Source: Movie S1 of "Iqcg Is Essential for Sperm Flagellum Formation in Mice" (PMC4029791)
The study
The authors make Iqcg knockout mice with a gene-trap cassette that cuts the transcript short, and compare them with wild-type mice in male and female fertility, testis and sperm structure, sperm movement, and the cilia of the trachea and oviduct.

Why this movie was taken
It is the wild-type control; a companion movie shows knockout sperm prepared in the same way. The cauda epididymis of a wild-type male was cut into small pieces in PBS and kept at 37°C for 25 min so that sperm could come out; the collected sperm were moved to a new culture dish and filmed on an inverted phase contrast microscope with a colour digital camera. There is one panel, with no fluorescent marker or stain; the colours have no reporter meaning. Frame interval, playback speed, magnification and scale are not given, and no clock or scale bar is visible in the first and last frames. The paper does not identify the other objects in the field.

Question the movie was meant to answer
Do wild-type epididymal sperm move under these conditions, and if so, how, and how much does this differ from cell to cell?

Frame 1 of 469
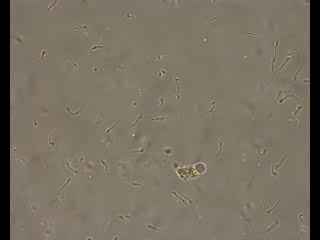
These are mature wild-type mouse sperm, released from the cauda epididymis and dispersed mostly as single cells. Each sperm has a compact head carrying condensed DNA and a flagellum whose thick midpiece holds the mitochondria. In the flagellum, axonemal dyneins burn ATP to slide neighbouring microtubule doublets, and regulatory complexes switch that sliding from side to side so that bends travel toward the tip. Cauda sperm are normally stored nearly quiescent, and release and dilution activate them. Simple PBS lacks the bicarbonate and albumin that support capacitation, so basal beating is a likelier expectation than full hyperactivation. IQCG is a calmodulin-binding protein, known in other organisms as part of the nexin-dynein regulatory complex, so the movie sets the wild-type beat against which its loss can be judged.

For now, the sperm point in all directions, with no shared heading. Some flagella are nearly straight, while others bend into a C or a shallow S, as expected of cells caught at different beat phases, although a stiff, immotile tail could also be curved. Thin distal tails fade from view, and blurred cells lie at other depths. The granular cluster with a rounded body is probably shed epididymal cells or debris. One frame cannot show which sperm are beating.

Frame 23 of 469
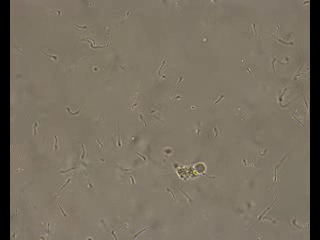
Most of these wild-type sperm are motile, and their axonemes are generating real bends: many cells have changed position, heading and flagellar curvature. The small round bodies and the granular cluster keep their places, so bulk flow is not carrying the sperm; the flagella must be driving them.

Output differs from cell to cell. Left of the cluster, one sperm advances a short way head-first, turning as it goes. Farther left, another flexes from a tight C to nearly straight yet stays put, so its dyneins work without net travel, probably because its head sticks to the dish, as mouse sperm often do in protein-free medium. Above it, a C-shaped sperm holds the same curve throughout. That cell's bend is therefore not a passing beat phase; it is probably dead, damaged or out of ATP, although its faint distal tail could still move unseen.

Faster cells cannot be matched reliably between frames, and without a time scale neither beat frequency nor hyperactivation can be judged.

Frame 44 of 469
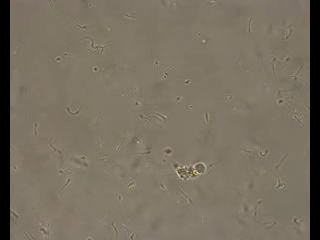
The sperm now separate by whether flagellar force becomes travel. Left of the cluster, one cell keeps its head at the same spot while its midpiece swings down across a neighbour's head and then back. The neighbour barely moves, so flow is not pushing the tail: its own dyneins bend it about an anchored head. This strengthens the earlier guess that heads stick, probably to the dish. Nearer the field's edge, a second cell also keeps its head in place while its visible midpiece shortens and lengthens again, probably as its bends tilt out of the focal plane.

Free cells do progress: just below the cluster, two sperm lay side by side, and one has left while the other remains straight and fixed. Others leave or enter view, although a change of depth can also do this. The C-shaped sperm still keeps its curve, supporting immotility. Stuck cells therefore include both beating and apparently inactive sperm, so lack of travel alone does not show axonemal failure.

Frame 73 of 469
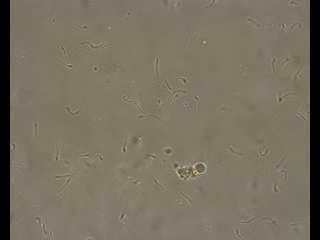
Attached sperm keep beating without getting anywhere. Above and left of the cluster, one cell holds its head in place while its midpiece arches, straightens, arches and straightens again. Such alternating bends, with the anchor unmoved, fit dynein-driven sliding that switches sides, although sampling is too sparse to give a beat frequency.

Attachment is not all-or-none. Nearer the cluster, a sperm swings its tail from one side of its head to the other while the head creeps only a short way sideways, so it probably pivots on a loose contact. Farther left, the sperm lying across its straight neighbour flexes from wavy to nearly straight, and its head shifts a little too, so that earlier "anchored" head is probably held loosely, by the dish or by the neighbour.

The original C-shaped sperm, the straight neighbour and the straight cell below the cluster still hold their shapes, strengthening the reading that they are inactive. Elsewhere, sperm keep rearranging around these fixed cells, consistent with free swimming.

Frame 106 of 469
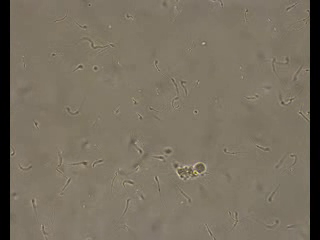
Held sperm are beating and turning in three dimensions. Left of the cluster, two neighbouring cells keep near the same spots while their midpieces shorten almost to dots, then lengthen again, most simply because they swing up out of the focal plane and back. The sperm crossing the straight cell also looks nearly end-on before lying flat beside it. Mouse sperm roll and beat out of plane in other work; here, pivoting about a loosely held head could give the same views.

Flagellar force probably reaches the surroundings too: among the crowded sperm above the cluster, a round body shifts a short way while other bodies stay put. That qualifies the earlier note that they keep their places, but a local push still fits better than bulk flow.

Right of the cluster, a C-shaped sperm looks curved through most of the interval, then a nearly straight one lies there. If it is the same cell, a lasting curve alone does not prove immotility. The original C-shaped sperm remains unchanged.

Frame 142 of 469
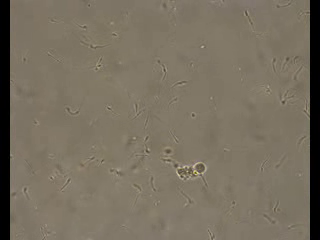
These sperm vary over time as well as between cells, so a held shape is not secure evidence of inactivity. Of the two neighbours left of the cluster, one flexes throughout, folding beside its head and then extending again, while the other keeps a shallow arch until the end, when it appears almost as a dot. That cell probably rolls or pivots intermittently, although its busy neighbour could have knocked it. The original C-shaped sperm and the straight cell below this group still do not change.

Contact limits travel without stopping the tail. One sperm, apparently held at the cluster's rounded body, swings its midpiece from nearly edge-on to pointing straight out, while the heavier cluster stays still. Higher up, a sperm arrives at a small round body and turns against it, probably held there briefly.

Two separate small bodies creep slightly the same way, so a weak flow may carry loose objects. This creep is only a small fraction of a midpiece length, much slower than the earlier sudden shift of a round body, which still looks like a push by a sperm, and too small to explain the sperm's large rearrangements.

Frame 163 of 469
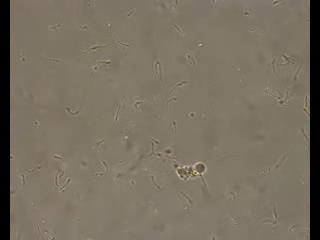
Motile sperm make deep bends and reverse them, which separates active bending from a frozen curve. Just right of the original C-shaped cell, what appears to be one sperm curls from nearly straight into a tight hook, then opens out at a new heading, while the C-shaped cell never changes. Dynein activity is probably switching sides along the active flagellum; the fixed cell more likely lacks ATP or regulation of sliding. Deep bends occur in hyperactivation, but a few reversals do not establish it here.

At lower left, the sperm seen almost as a dot and its busy neighbour both extend again, and one swings against the still, straight cell. Renewed reshaping makes active rolling or pivoting likelier than a single knock, though contact may contribute.

A bright body above and left of the cluster drifts leftward by about a third of a sperm's visible length, but other loose bodies hardly move. Local stirring by nearby sperm therefore fits better than one flow through the whole field. The hooking sperm shifts slightly the opposite way, so such drift is not carrying it.

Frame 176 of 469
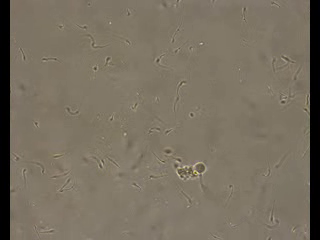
Sperm here show flagellar work being turned into either turning or travel, depending on contact. Beside the original C-shaped cell, one sperm keeps its head nearly in place while its midpiece foreshortens, folds into a V, extends and foreshortens again. Repeated reshaping about a steady head best fits a beating flagellum pivoting on a loose hold. Farther toward the cluster, another sperm rotates from lying crosswise to lengthwise with little net shift, probably for the same reason.

In the group above and left of the cluster, one sperm appears to move about a midpiece length away from its neighbours, then arches with less advance, so travel is probably intermittent. Others cannot be matched reliably.

The C-shaped cell and the straight cell below the cluster remain fixed. All cells seem frozen early on, but that is a repeated image, not a shared pause in beating. The hooking sperm now shifts leftward, so its path no longer argues against drift.

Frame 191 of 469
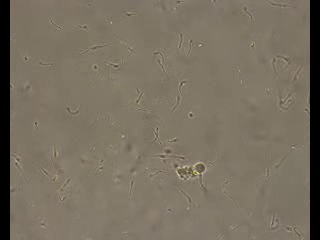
Contact between sperm shapes where flagellar work goes. Farther left and above the cluster, two sperm appear joined at or near their heads, with midpieces pointing in opposite directions. Their junction stays put while one arm swings from curled up, through a V, to nearly straight late in the interval; the other arm keeps its line throughout. Only one flagellum visibly works, so this is probably an active sperm held to an inactive one, and its bending carries the pair nowhere. Mouse sperm attached in twos at the head and tethered to the surface occur in other work (PMC4354980), although a chance overlap or adhesion to the dish would look the same here.

At lower left, the sperm beside the fixed straight cell folds its midpiece into a hook beyond it and keeps some curve, while the straight cell does not yield. Nearby, an arched sperm holds its bend, then straightens as its head shifts slightly: another lasting curve that proved reversible. A short-looking sperm lengthens and shortens again in place, supporting out-of-plane pivoting. The original C-shaped cell and the straight cell below the cluster still show no activity.

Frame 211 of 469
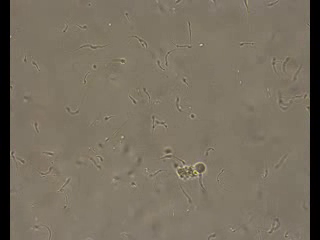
Attached sperm now swing through large angles without travelling, so the force is real but goes into rotation. Left of the cluster, one cell's midpiece sweeps from one side of its head to lie almost alongside its neighbour, while both heads stay close to their places. Farther left, another goes from lengthwise, through nearly end-on, to crosswise at almost the same spot. That sequence strengthens the reading of out-of-plane pivoting on a loose hold.

The sperm beside the fixed straight cell stays folded for about half the interval, then opens quickly and remains extended. Its dyneins probably hold a one-sided bend before sliding switches, though release from contact could do the same.

The head-to-head pair bends into a V, then returns to nearly straight about the same junction, which makes true attachment likelier than chance overlap. The original C-shaped cell and the fixed straight cells keep their shapes, so inactivity remains the best explanation for them.

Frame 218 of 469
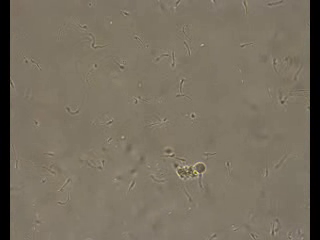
The flagella rebuild and release bends within a few frames, even where the cells stay put. The sperm beside the fixed straight cell folds again into a hook after its long extension and keeps it. Release from contact could explain the earlier opening, but repeated folding better fits its own dyneins. Just above the cluster's rounded body, an arched sperm stays curved, then straightens late, so its curve too was reversible.

In the head-to-head pair, one arm curls sharply while the other keeps its straight line and their junction hardly shifts. The bend is therefore probably made by one flagellum's own dyneins and is not passed on through the shared contact; the straight partner gives no sign of beating.

Left of the cluster, one of two adjoining cells shrinks from an arch almost to a dot, then extends at a new angle, again consistent with out-of-plane pivoting. Several sperm midway above the cluster rearrange around a shared spot, perhaps through adhesion or crowding. The original C-shaped cell still holds its shape.

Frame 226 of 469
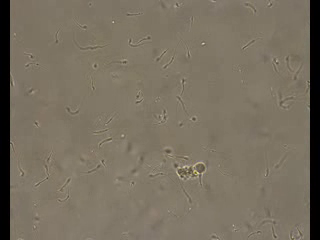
Attached sperm keep bending, and many swing in depth as well as sideways. At lower left, a round dot is replaced by an extended midpiece at the same spot, joining two other sperm in a chain; most simply, the dot was a sperm seen end-on that has tipped into the focal plane, which supports the earlier pivoting interpretation. The reverse happens left of the cluster, where a straight sperm turns slightly and then shows only a dot, although replacement by another cell is possible.

Between these places, a sperm joined to a neighbour near its head forms a deep arch and then straightens while the junction stays put, as dynein-driven sliding builds and releases one bend. The head-to-head pair also keeps its junction as its curled arm swings open, so adhesion restrains travel but not bending. Repeated images make the timing unreliable. The hooked sperm beside the fixed straight cell keeps its fold with small changes, whereas that straight cell and the original C-shaped cell remain unchanged.

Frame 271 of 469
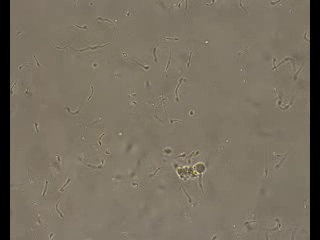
Many attached flagella are beating in three dimensions. The clearest case is just above the original C-shaped sperm: a lengthwise cell foreshortens to a dot, stays end-on for a while, then reappears at the same place, tilts and curves. One sperm tipping out of the focal plane and back explains this better than two cells trading places.

In the head-to-head pair, the junction holds while one arm runs twice through the same series: straight, hooked, upright, swung down into a V, straight again. Each round takes about 21 frames and proceeds in small steps, as expected of rhythmic dynein switching, while the other arm does not bend. Without a frame rate this period cannot be turned into a frequency, and a much faster beat caught at intervals is not excluded.

Left of the cluster, the grouped sperm foreshorten together, then reappear crossed or lengthwise, probably through rolling about loose contacts, though cells may also have been exchanged. The lower-left chain no longer holds its arrangement, so that contact was probably temporary. The hooked sperm beside the fixed straight cell has reopened, while that cell, the C-shaped sperm and the straight cell below the cluster remain unchanged.

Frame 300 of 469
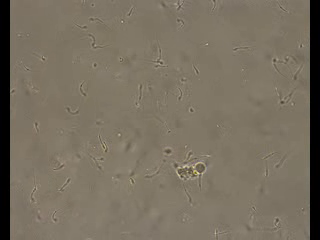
Contact between sperm is turning flagellar force into rotation, now at a second site. Midway above the cluster, two or more sperm come to share a point early in the interval; their arms swing from almost in line to a V and then a T, while the meeting point barely moves. Head-to-head adhesion probably holds them, although crowding or sticking to the dish could too. In the earlier head-to-head pair, one arm curls soon after the start, stays curled for several frames, straightens and curls again, as expected if dyneins rebuild a bend while the junction resists travel.

Just above the original C-shaped sperm, the pivoting cell again shrinks to a dot and re-emerges, this time curved the opposite way. The repeat strengthens the out-of-plane reading, but the reversed curve could mean either a dynein switch or a half-roll of the cell. The C-shaped sperm and the straight cells at lower left and below the cluster remain unchanged.

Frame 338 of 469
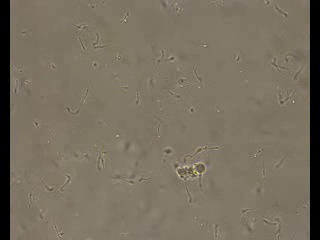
Adhesion between these sperm now looks graded: some joins hold while others give way. Midway above the cluster, the meeting point itself shifts, a lower arm joins to make a Y, then a sperm lies detached below and the remaining two look separate. That weakens the earlier reading of firm head-to-head attachment there; crowding or brief sticking fits better. The original head-to-head pair keeps its junction while one arm foreshortens, hooks and reopens.

The cluster also holds live cells. A sperm at its upper surface swings from a low arch to reach outward, while the heavier cluster does not move. Just above the original C-shaped sperm, the pivoting cell tilts crosswise and returns nearly straight, this time largely in the focal plane.

The C-shaped cell stays rigid. The straight cell below the cluster turns by roughly 10-15° without beating, its head end staying put, so it is probably being swung passively about a hold. At lower left, a neighbour's midpiece comes up to one end of the fixed straight cell and overlaps it by the end, making that cell look hooked although its own outline has not changed.

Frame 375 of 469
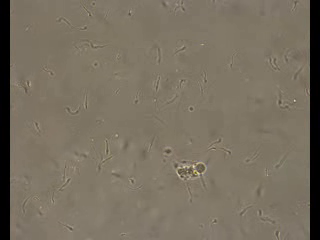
Sperm that share a contact are still bending and swinging independently. Left of the cluster, two cells start side by side, fold into arches, then fan out from a nearly fixed base, so a loose hold probably turns each flagellum's force into rotation. The head-to-head pair passes from a V to nearly straight, then to an arch and a V again about its junction.

At lower left, the neighbour overlapping the fixed straight cell swings its midpiece across that cell's end, then lies apart from it, leaving the straight cell in its old place and shape, as expected if that cell is inactive. At the cluster, the sperm noted at its upper surface now lie clear of it, so any attachment there was temporary.

Above the unchanged C-shaped sperm, the pivoting cell fades to a faint tail, reappears almost as a dot, then lies lengthwise: another out-of-plane excursion.

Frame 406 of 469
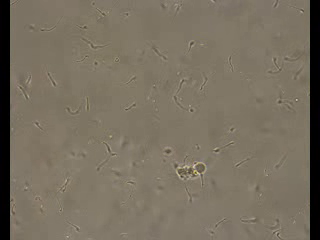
Attached sperm keep turning dynein force into rotation, while one neighbour appears to convert it into travel. Far above the cluster, on the left side, two sperm begin almost end to end. One keeps its head near the same spot while the other shifts stepwise away, its apparent head leading, and a clear gap opens. The fixed C-shaped cell and round bodies rule out matching bulk flow, so it is probably swimming and any contact was temporary.

Left of the cluster, the fanned pair closes to lie side by side, folds apart into an angle, then opens to a Y about a nearly steady contact. At lower left, the motile midpiece crosses the fixed straight cell, then lies alongside it again without bending it. The head-to-head pair also flexes from wavy to a V, nearly straight, then an open V.

Above the C-shaped cell, the pivoting sperm tilts, almost disappears, then hooks and straightens. This again fits movement out of the focal plane; the C itself remains rigid.

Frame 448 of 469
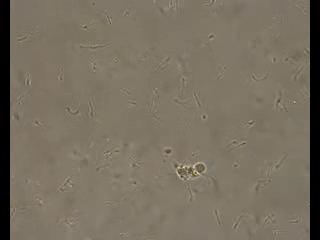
Flagellar force is now moving the surroundings while adhesion still keeps many cells from travelling. In the mid-field group above the cluster, a round body beside a sperm stays nearly still at first, then shifts stepwise away over the second half. The cluster and other small bodies hardly move, so bulk flow does not explain it; a nearby beating sperm probably pushes or tows it.

The head-to-head pair runs through one order twice, from a V to nearly straight to an arched hook and back to a V, then ends nearly straight. The V recurs near frames 406, 426 and 447, so the one active arm repeats its cycle about every 20 frames; without a frame rate, that gives a period but no frequency.

At lower left, the motile midpiece crosses the fixed straight cell, lies beside it and swings away again. Above the C-shaped sperm, the pivoting cell bends across toward it, touches or overlaps it, then returns lengthwise. Neither fixed cell changes shape. Beating neighbours thus neither bend these cells nor set off beating, strengthening the case that they are inactive.

Left of the cluster, the Y-shaped group opens a gap, so that contact was partly temporary.

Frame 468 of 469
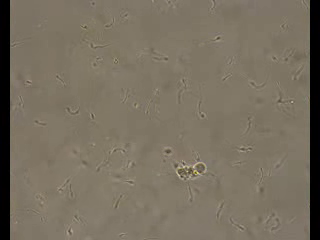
These wild-type flagella are still bending and swinging at the end of the movie, so motility lasts through the recording. Left of the cluster, one grouped sperm deepens from a slight curve to a wide arch over most of the interval, while its neighbour pivots about one nearly fixed end. Dyneins probably build that bend one-sidedly while contact restrains travel, although slow rolling of a curved cell would look similar.

In the head-to-head pair, one arm rises and hooks while the other stays nearly straight, as it has in earlier cycles, so one active sperm is probably held to an inactive one. Above and right of the cluster, a C-shaped sperm becomes nearly straight, tilts, then is C-shaped again at the same place, so matching start and end shapes can hide activity. The original C-shaped sperm and the lower-left straight cell look unchanged throughout. The straight cell below the cluster does not beat either, but it has turned by about 50° since early in the movie while its head end stayed near one spot, probably passively.

The control therefore contains beating, pivoting, occasionally travelling and apparently inactive sperm. Adhesion probably limits progress for many, and frequency and hyperactivation remain unmeasured.

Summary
Mouse sperm move when axonemal dyneins, fuelled by ATP, slide microtubule doublets and switch sides to bend the flagellum. No clock is shown, so times are frame numbers, and nearly half the frames repeat the one before. By frame 23 many wild-type sperm had changed place and curvature while the cluster stayed still. Between frames 23 and 73 they separated into swimming, held-but-beating and apparently inactive cells. From frame 106, held cells repeatedly foreshortened and reappeared, fitting pivoting out of the focal plane; other work describes mouse sperm loosely tethered by the head that rotate about the attachment (PMC4354980). One head-to-head pair kept its junction from start to end while one arm beat; other contacts gave way (frames 338, 375, 448). Loose bodies mostly crept; one shifted most of a midpiece length as a sperm reached it (frames 97–106) and was moved again at 417–447. Bending continued to frame 468. The C-shaped sperm and the lower-left straight cell never changed. The straight cell below the cluster is one cell throughout: it does not beat, but turns by about 50°, mostly after frame 200.

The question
Yes, wild-type epididymal sperm move under these conditions: deep reversing bends (frames 142–163), repeated pivoting (226–271) and some head-first travel (1–23, 375–406) show it. Cells differ widely. Some travel, many bend or rotate in place, and a few never visibly beat, including two straight cells near the right side. The clearest beat, in the active arm of the pair, repeats about every 21 frames across the movie. The movie therefore answers clearly that they move, but only partly how and how much they differ. The missing time scale prevents conversion to beat frequency or speed, and faint distal tails and changes of depth hide the motile fraction and hyperactivation. By itself it says nothing about IQCG. In the companion knockout movie, no cell is seen to swim or beat and few have a recognisable tail; an independent Iqcg mutant also loses tails (PMC3931569), so that immotility need not be a fault of beat regulation alone.

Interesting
1. Some sperm hold one shape throughout, C-shaped or straight, even when neighbours touch them. They may be dead, short of ATP or unable to switch sliding. A second C-shaped cell, right of the cluster, kept its curve for about 100 frames before a straight, moving cell lay in its place, so a long-held curve alone is not proof. I am fairly sure of inactivity in the cells that never change, unsure of its cause. Live/dead dye, ATP measurement and reactivation of demembranated sperm would separate these.

2. In the head-to-head pair, one arm keeps its line through the movie while the other beats. An active sperm is probably bound to an inactive one, rather than two working against each other. A multi-armed group at the right also persists. Persistence is secure; true head adhesion is less so, though head-attached, tethered pairs of mouse sperm are known (PMC4354980). Albumin, a non-stick dish and head-membrane labelling would test it.

3. The hooked sperm beside the lower-left straight cell stays folded for stretches, then opens (frames 191–271). This could be calcium-biased, one-sided bending, but contact or slow rolling also fits. My confidence is low; high-speed 3D imaging with a calcium indicator and CatSper inhibition would test it.

